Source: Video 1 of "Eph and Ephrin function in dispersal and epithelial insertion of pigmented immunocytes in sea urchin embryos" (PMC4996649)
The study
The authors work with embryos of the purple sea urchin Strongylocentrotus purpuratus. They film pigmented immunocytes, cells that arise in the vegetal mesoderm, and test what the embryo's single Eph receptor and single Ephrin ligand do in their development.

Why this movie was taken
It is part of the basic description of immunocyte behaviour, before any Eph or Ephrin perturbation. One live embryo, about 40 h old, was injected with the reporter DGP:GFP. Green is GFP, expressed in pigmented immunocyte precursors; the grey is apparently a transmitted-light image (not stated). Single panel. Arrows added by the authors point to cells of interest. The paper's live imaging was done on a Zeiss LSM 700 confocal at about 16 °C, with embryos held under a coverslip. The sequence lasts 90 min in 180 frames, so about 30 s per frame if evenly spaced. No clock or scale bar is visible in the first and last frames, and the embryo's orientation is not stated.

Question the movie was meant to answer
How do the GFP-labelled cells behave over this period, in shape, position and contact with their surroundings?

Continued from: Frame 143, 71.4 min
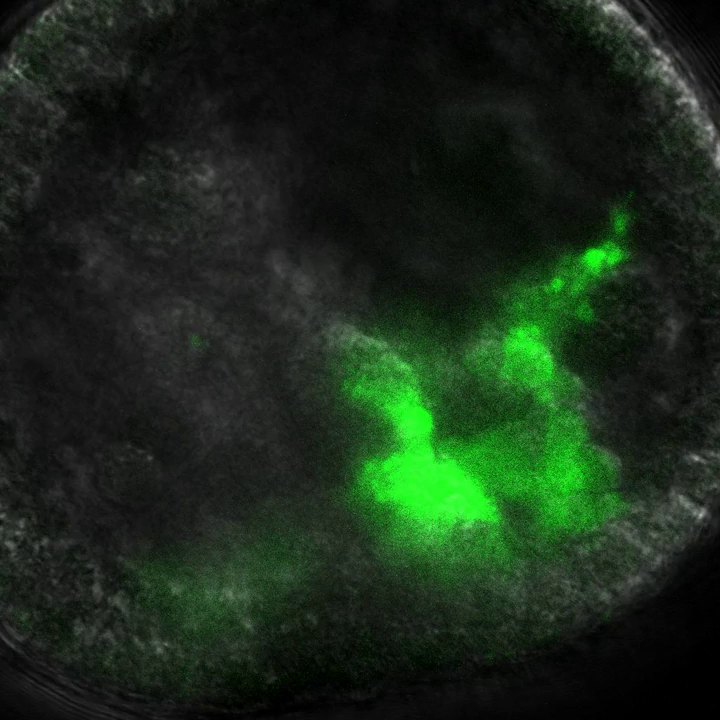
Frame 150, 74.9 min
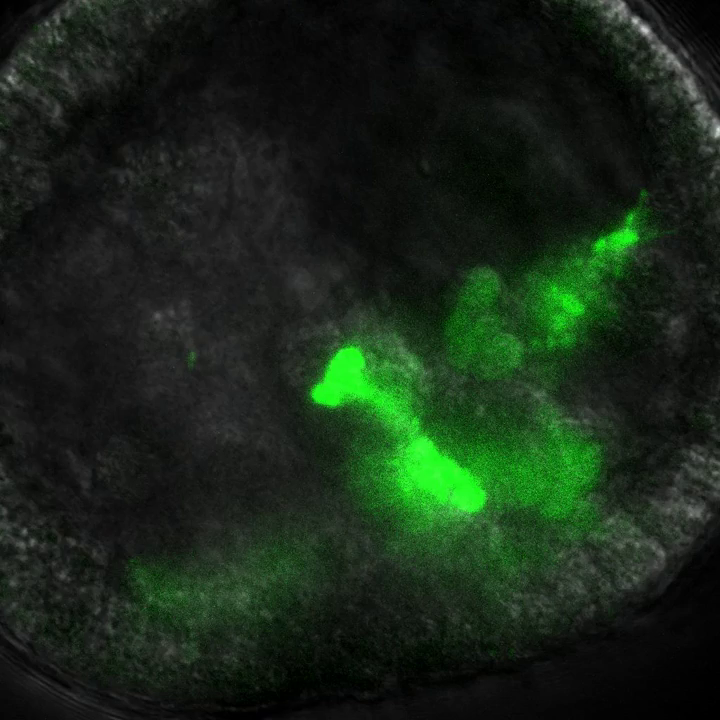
The bright neighbour is moving cytoplasm into its outgrowth while its base thins, as if it could be starting to move. A small tip at 71.9 min swells into a compact knob by 73.4 min and a two-lobed head by 74.9 min, as the base slims from a wedge to a rod and its flank spikes disappear. Contraction at the base probably helps drive this flow, although earlier outgrowths reversed. The head grows past the dim lobe, which keeps its own granular outline and is probably a separate, weakly labelled or unlabelled cell.

The spheres near the wall-side precursor multiply within about a minute: one stands alone at 73.4 min, a second appears by 73.9 min, and the cluster then elongates and dims. Such speed again suits blebbing. Around 72 min the bright lobe in the gap runs straight into the wall-side precursor, and a beaded link to the blurred precursor is lost soon after, so the spheres may be the wall-side precursor's rear.

That precursor's front dims, then sharpens into a wedge with fine, filopodium-like threads toward the ectoderm, without visible insertion. The blurred patch on the neighbour's far side comes partly into focus as a pointed tip near the ectoderm, strengthening the case for another labelled precursor there.

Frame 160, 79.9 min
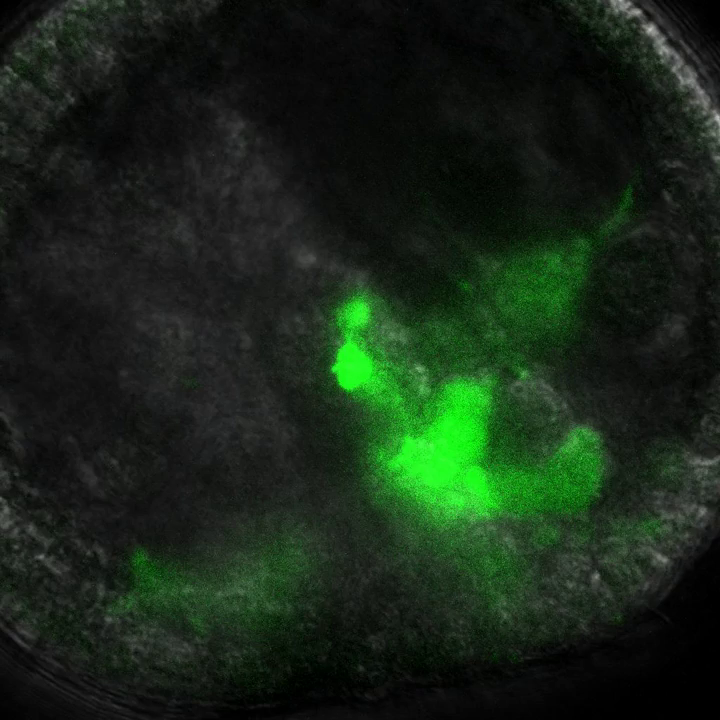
The bright neighbour returns its bulk to the base and starts a new broad outgrowth, so its previous flow into the head reversed without carrying the cell along. Its head shrinks to a small knob by 77.4 min and nearly vanishes by 78.4 min, while the base swells into a rounded mass. From 78.4 min a smooth dome rises from that mass and becomes a thick column toward the wall-side precursor by 79.9 min, as the head returns as two beads. The cell probably shares cytoplasm between competing protrusions, though focus contributes and part of the mass may belong to the adjoining blurred precursor. That precursor raises its own lobe, so the two flank a granular, apparently unlabelled cell; contact is unproven.

The wall-side precursor becomes studded with small, bright knobs until 78.9 min, probably blebs or short protrusions, though GFP-rich vesicles are possible. It also holds a hair-thin thread into the open cavity at 78-79 min, on the side away from the ectoderm, so it probes in both directions. The larger spheres form a chain toward its rear, favouring their being part of it. By 79.9 min it blurs, probably leaving focus, but keeps a thin process toward the ectoderm, without visible insertion. On the bright neighbour's far side, the other labelled cell now shows two thin points at its ectodermal end.

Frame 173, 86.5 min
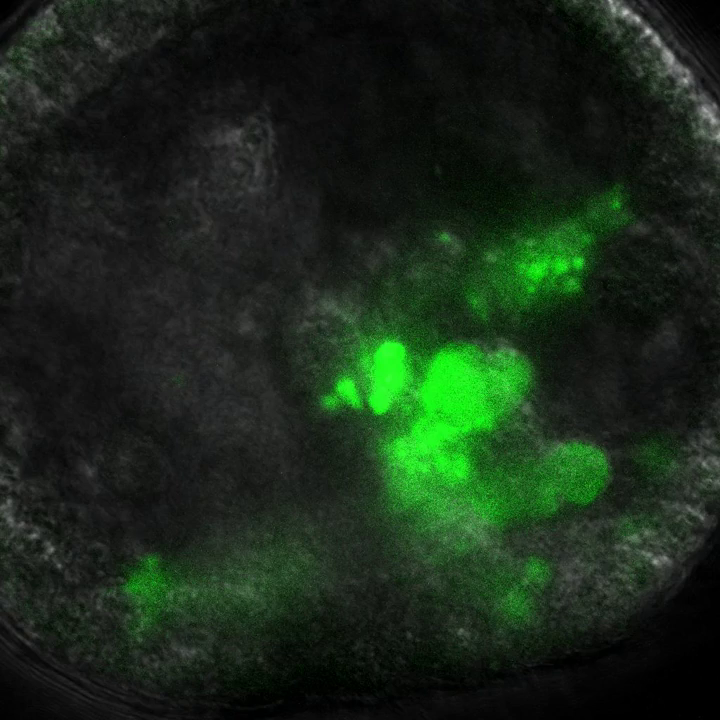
The bright neighbour drives its new column into a large, rounded lobe, and a large share of its GFP-rich cytoplasm seems to follow. The column lengthens and narrows at its neck by 82 min, thickens into a club by 84.5 min, then leans toward the granular, apparently unlabelled cell as the base turns dim and patchy. By 86.5 min the lobe holds about half of the GFP signal of lobe and base together, up from about a quarter at 79.9 min, and a second, dimmer lobe overlaps the granular cell, though contact is unproven. The smooth front suggests pressure-driven flow, probably from contraction at the base. An earlier shift like this reversed, so it does not yet show migration.

The separate-looking beads fuse and part repeatedly. By 86.5 min they are one oblong lobe with fragments farther into the cavity, probably parts of a branched process joined outside this plane.

The wall-side precursor keeps its process toward the ectoderm. A sphere near its rear swells, dims and is lost by about 85 min, consistent with a bleb, and its small bright knobs return at 86.5 min. Insertion is still not visible. The blurred precursor's lobe rounds into a bulb, and a faint two-lobed GFP patch appears by the nearby ectoderm. On the neighbour's far side, the labelled cell's ectodermal end fills into a bright lobe.

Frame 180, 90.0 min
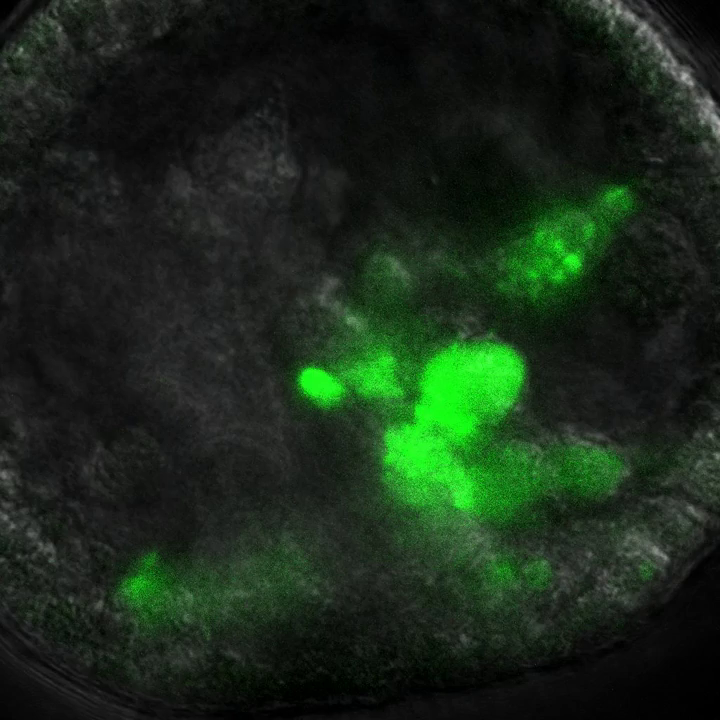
The bright neighbour expands its new outgrowth but keeps much of its GFP-rich cytoplasm in the base, so the movie ends without showing its whole body follow a protrusion. The dimmer lobe fills by 88.5 min and joins the brighter one as a single smooth head, probably by pressure-driven flow. A filopodium-like spike appears at 87.5 min and is mostly gone within a minute. On the cavity side, the fragments coalesce at 87 min, then GFP shifts outward into a bright oval tip as the part behind dims, as if cytoplasm is moving along a process.

The wall-side precursor's process gains a rounded tip near the ectoderm, without visible insertion. Bright spots now scatter across its body, so they could be surface knobs seen face-on or internal structures. A small sphere behind it appears by 87.5 min and dims by 89 min, consistent with a bleb.

Overall, these unperturbed precursors reshape within minutes, mostly by reversible probing, but they differ in travel. The rounded cell crossed more than two cell diameters before fading from focus, the wall-side cell ends about one and a half diameters from its start, and the bright neighbour's base crept by less than one. Membrane contact remains unproven.

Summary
Pigmented immunocyte precursors are mesenchymal cells that cross the embryo's interior toward the ectoderm. Here DGP:GFP shows a few of them continually reshaping, probably through actin-driven protrusion and cortical contraction. From 0 to 10 min the bright neighbour loses a beaded link to the rounded cell. Near 17 and 21 min the two reach toward each other and part. The rounded cell extends filopodium-like processes from 12.6 min, then travels: about 1.4 cell diameters by 26 min and about 2.5 by 50 min, its blurred halo crossing the open cavity while the ectoderm stays in place. It is the clearest migration in the movie. The bright neighbour grows and withdraws outgrowths (32, 50, 75 and 80 min), ending with a large smooth head at 90 min, while its base creeps by less than one diameter. Another precursor extends toward the ectoderm from 32 to 44 min, partly retracts by 50 min, and later holds thin processes near the wall; its body ends about one and a half diameters from its start. Late in the movie a further GFP-labelled cell, probably another precursor, comes into focus near the ectoderm on the bright neighbour's far side, with thin points (78 min) and then a bright lobe.

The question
The movie answers this partly. Shape is answered clearly: precursors change form within minutes, using thin processes, blunt arms and rounded lobes, most of them reversible (10.1, 14.1, 31.7, 49.8, 79.9 and 90.0 min). Position is answered in part: cells in the same embryo range from migrating (rounded cell) to nearly stationary (base of the bright neighbour). The embryo rotates by about 5 degrees, mostly in the first 10 min, which is too little to explain the larger shifts, but tilt and focus changes could still contribute. Contact is only suggested: processes approach other precursors (17.6, 21.6 and 56.8 min) and the ectoderm (44.2 and 66.9 min), but one optical plane cannot prove touching. I saw no clear insertion into ectoderm; in another movie from this study, the whole cell body comes to lie against and among the epithelial cells within 30 min, and nothing like that happens here.

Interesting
First, smooth spheres swell within a minute or two (65.4 and 73.9 min) beside precursors that also make thin spikes (14.1 and 61.3 min). The precursors may combine bleb-like and actin-based protrusion. I am moderately confident, although some lobes last longer than the roughly 1-2 min that blebs take to retract in other cells (PMC4632591), and which cell made some spheres is unclear. Membrane and F-actin reporters, with myosin or Arp2/3 inhibition, would test this.

Second, the bright neighbour's base thins as a head grows (74.9 min), then refills as the head shrinks (77.4 to 79.9 min), and dims again as the last lobe fills (79.9 to 86.5 min). Protrusions may compete for cytoplasm while the base is weakly anchored; in zebrafish germ cells, blebs fill by moving cytoplasm within the cell, without a change in cell volume (PMC6391022). My confidence is low to moderate, because focus also changes. Volumetric imaging of cell volume, and laser cutting at the base, would separate these.

Third, the wall-side precursor shows many small bright spots (78.9, 86.5 and 90.0 min). They could be surface blebs or GFP-rich vesicles; a link to pigment granules is only a guess. My confidence in their identity is low. A membrane marker with z-stacks, and imaging of echinochrome, would decide.

